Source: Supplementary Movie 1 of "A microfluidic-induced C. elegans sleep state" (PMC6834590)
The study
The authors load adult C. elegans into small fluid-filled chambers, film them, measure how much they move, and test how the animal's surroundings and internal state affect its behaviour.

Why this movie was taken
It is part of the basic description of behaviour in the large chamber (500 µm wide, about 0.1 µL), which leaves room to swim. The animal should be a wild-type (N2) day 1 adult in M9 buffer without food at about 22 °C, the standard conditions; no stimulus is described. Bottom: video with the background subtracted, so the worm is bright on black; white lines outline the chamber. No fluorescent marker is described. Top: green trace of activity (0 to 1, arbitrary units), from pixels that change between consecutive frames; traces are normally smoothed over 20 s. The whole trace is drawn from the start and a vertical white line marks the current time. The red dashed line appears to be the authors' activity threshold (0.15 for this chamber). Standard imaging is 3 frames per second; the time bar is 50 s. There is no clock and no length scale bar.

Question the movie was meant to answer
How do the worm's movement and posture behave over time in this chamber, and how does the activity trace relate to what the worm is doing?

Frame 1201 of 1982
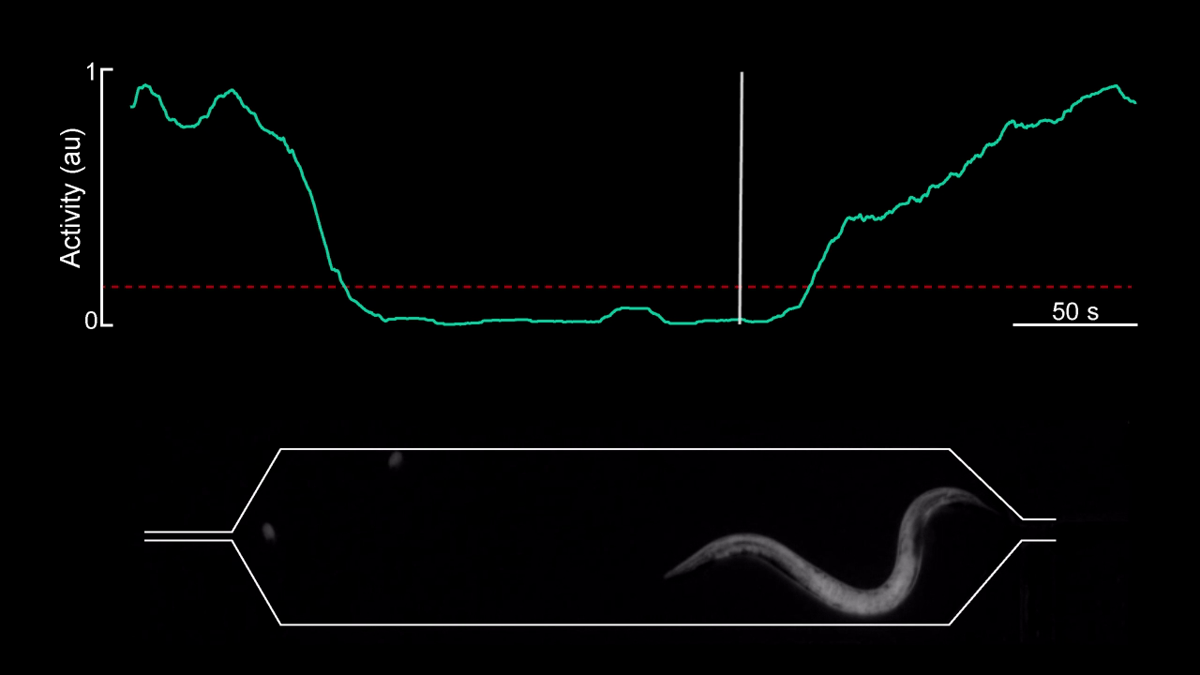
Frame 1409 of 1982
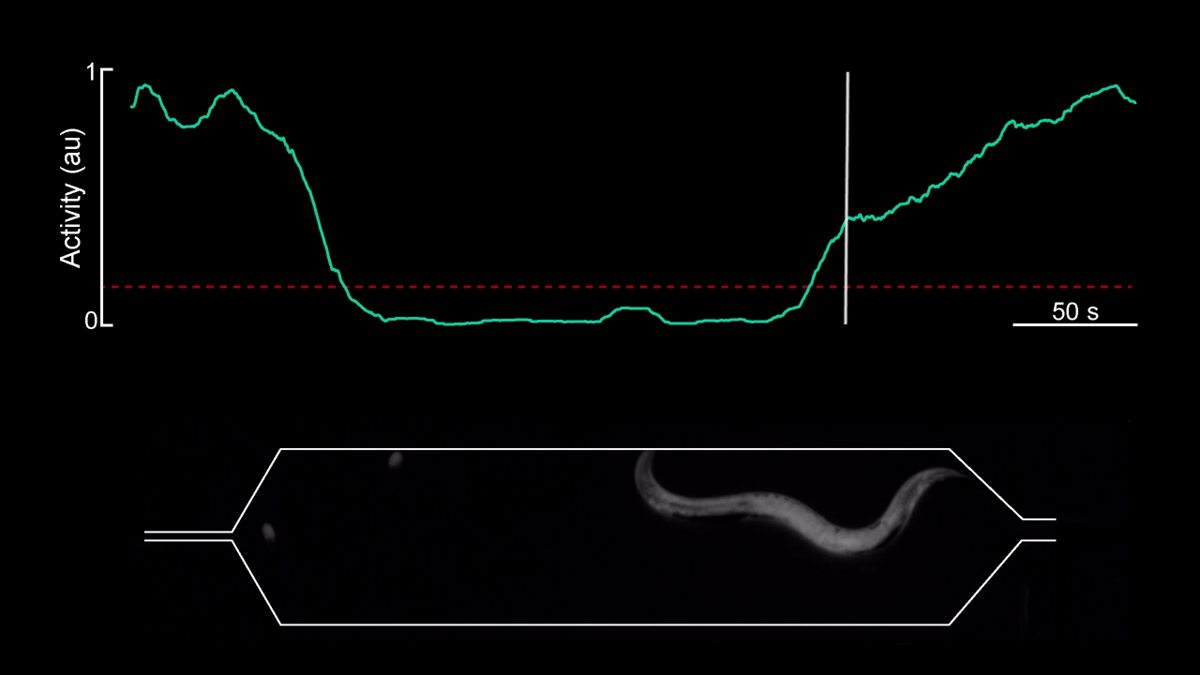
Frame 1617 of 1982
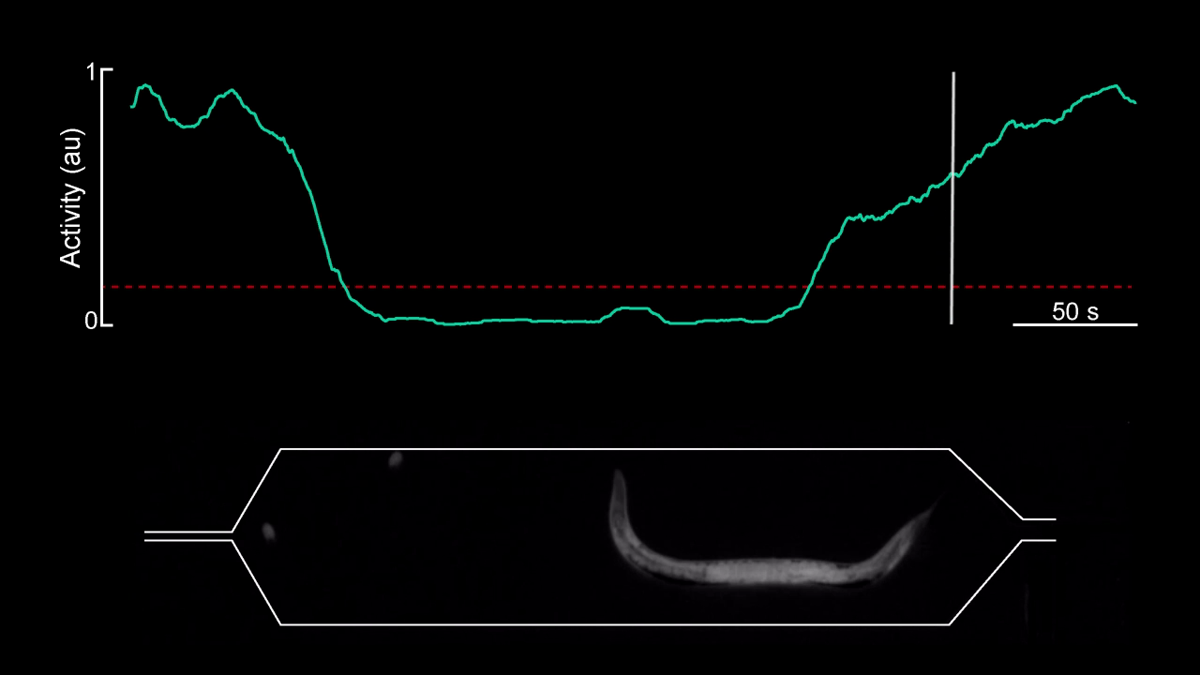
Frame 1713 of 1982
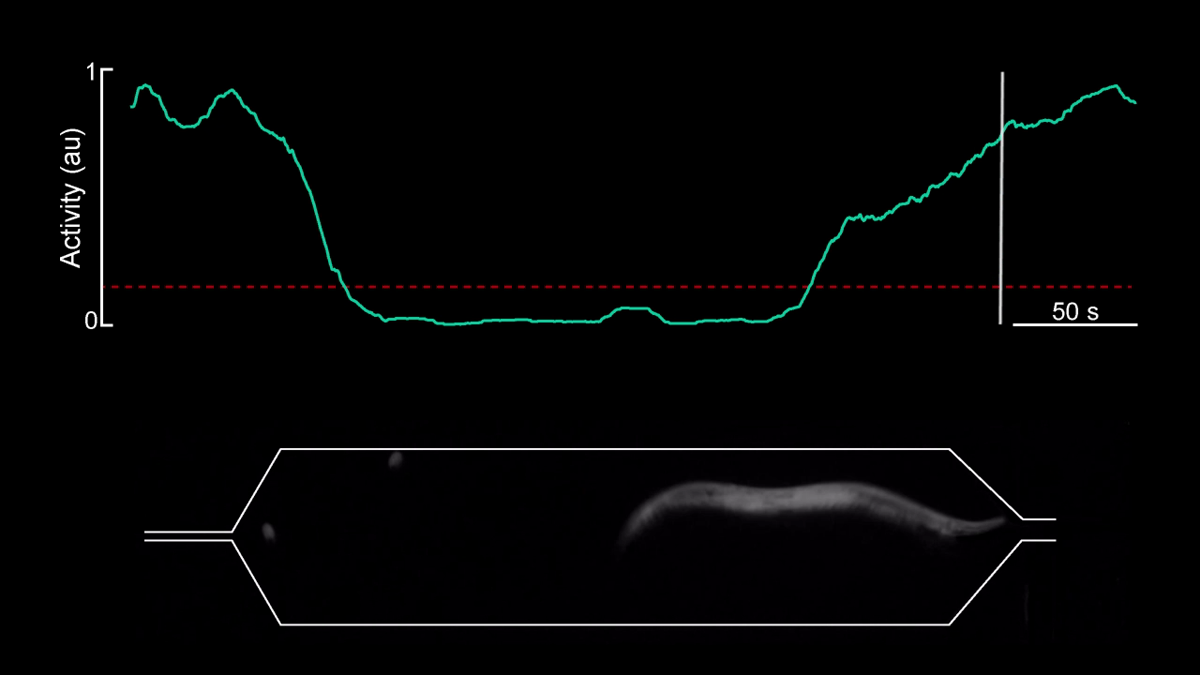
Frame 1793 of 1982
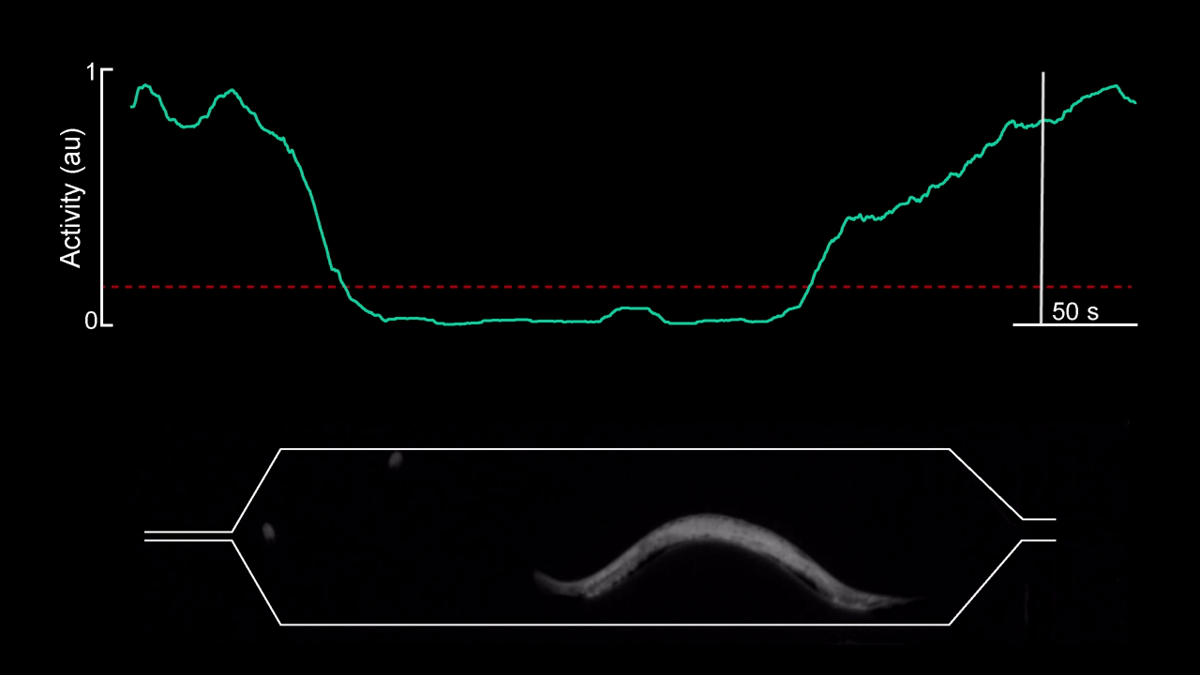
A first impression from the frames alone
Waking proceeds from head to tail, and the trunk holds its resting bend while the head moves vigorously. Seen: at frame 1299 the head is bent the opposite way while midbody and tail keep the resting shape. At 1355 and 1409 the head swings along the side wall with the posterior still bent, and at 1468 the region near the tail is the last one curved. This lasts about 45 s before strong whole-body bending. Inference: head circuits may be released first, with the trunk held under separate inhibition or below a recruitment threshold. Established work couples segments by proprioception, so such long uncoupling from active head bending is notable. It also argues against weakness of the whole body.

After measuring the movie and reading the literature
Head wakes first while the trunk stays bent
In the one freely swimming wake-up filmed, the front third of the worm moved, soon vigorously, for about 48 seconds while the rear half kept a fading version of its sleeping bend, and then the whole body began to bend abruptly.

First, what is missing: only one free-swimming wake-up is filmed, its arousal was not tested, and no neurons or muscles were recorded. A rule about waking, and any mechanism, is therefore untested.

In that one exit the worm moves from the front. At frame 1265 its head, until then lying in the resting curve, bends to the opposite side. Over about 13 s this bend creeps back to a quarter of the body. From about 1329 the head and neck swing strongly and reverse repeatedly, while the rear half keeps its sleeping bends with the same sign. At 1497, about 48 s after the first head bend, the rear joins abruptly. Times come from the scale bar; a new image appears only every 1.65 s.

The contrast is large. During 35 s of vigorous head movement the midtrunk makes a sizeable change in 5% of image steps, against 66% in the same animal before sleep. That excludes a normal wave delay. Simple pinning is unlikely, because the rear turns and the tail tip travels while the bend persists.

Several results limit the claim. The trunk bend is not fixed: the middle relaxes, and the main bend weakens and shifts from 60% to 71% of body length. A sensitive threshold makes most regions depart together, and a stricter one puts the tail before the 60-75% region, so the order is front before rear, not strictly head to tail. A small bout in mid-sleep was not head-first. Later awake swimming also has a quiet tail, though not a quiet midtrunk.

In two of two other usable exits an end leads, but briefly. After blue light in Movie 3 the head leads by under 2 s. In Movie 2 the right end, probably the head, leads steadily by about 5 s after intermittent movements that may be twitches. Movie 2's entry into sleep is staged too, with the ends stopping last. Both animals are confined. None of five other movies shows a 48 s lag.

The best reading is regional waking in this animal. Separate trunk inhibition and insufficient drive cannot be told apart, and alert head searching remains possible. Activity confined to the head argues only modestly against weakness, since the trunk alone could be weak.

The source text, Figs 1 and 2 and the supplement search report no order along the body. The nearest opened paper already separates head from body quiescence; another shows posture frozen with tone. What remains new is one time course. Mapping onset along the body in the authors' 47 swimming animals would show whether it is a rule.

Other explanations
1. Ordinary phase delay of a swimming wave (3%). Against: many head reversals with 0 rear reversals over 35 s.
2. Sub-threshold drive or weak wave propagation without special inhibition. This is a mechanism for regional waking, not an alternative to it. For: the active region spreads gradually from about 30% to 45%; later awake swimming also has a quiet tail (0.17 of steps at 75-95%, frames 1801-1981). Against: midtrunk is active there in 0.61 of steps and 0.05 during exit. Cannot be separated from local trunk inhibition; given regional waking, I hold weak drive slightly more likely.
3. Mechanical hindrance by wall or funnel (12%). For: both ends are near walls part of the time. Against: the rear rotates freely while bent, and the worm swam in the same place before sleep.
4. Awake head searching or quiet wakefulness (23%). For: arousal was not tested; the rear can be quiet in wake. Against: the rear posture is directly inherited from sleep.
5. Tracking, aliasing or splice artefact (2%). Against: raw frames show it, and the same measurement finds rear bending before sleep and after 1497.

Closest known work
Nearest opened: PMC7252393 (passages). During stress-induced sleep worms are scored immobile, head mobile with body immobile, or both mobile; aptf-1 (RIS-defective) mutants mainly fail in head quiescence. Same: head and body quiescence are separable. Differs: static 5 s scoring, no time course of waking. What is left as new is one curvature time course of a spontaneous adult exit with a long front-only stage.
PMC6736843 (passages): RIS photoactivation freezes bends with muscle tone kept; anterior third elongates. Differs: induced stop, many animals resume within 2 s.
PMC7939084 (passages): adult microfluidic sleep; animals are said to wake quickly; an odour elicits slight head movement in sleepers. Differs: no measured head-to-trunk lag in the passages read.
Found but not opened: PMC4099128, PMC2834598, PMC7478975. Iwanir 2013 (PMC3571756) was seen only as a citation. Work on separable head and body oscillators is recalled, not tested. Any of these may already describe head-first waking.

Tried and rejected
Tests the claim needs but that could not be run here: onset by body position over many free exits (only one is filmed); arousal test during the interval; neural or muscle imaging; sampling fast enough to compare stroke rate.
First segmentation failed near walls because of the drawn outline; redone with the outline masked. First motion maps and views of Movies 2-4 used a crop that missed part of the animal; discarded and redone. The low-threshold onset measure gave simultaneous departure at 1273, probably because the first head bend shifts the whole animal (inference); it is reported, and sign reversal and sustained change are used for the claim. Dropped: my earlier statement that staging is specific to exit. Movie 1's entry stops within about 6 s, but Movie 2's entry is staged.

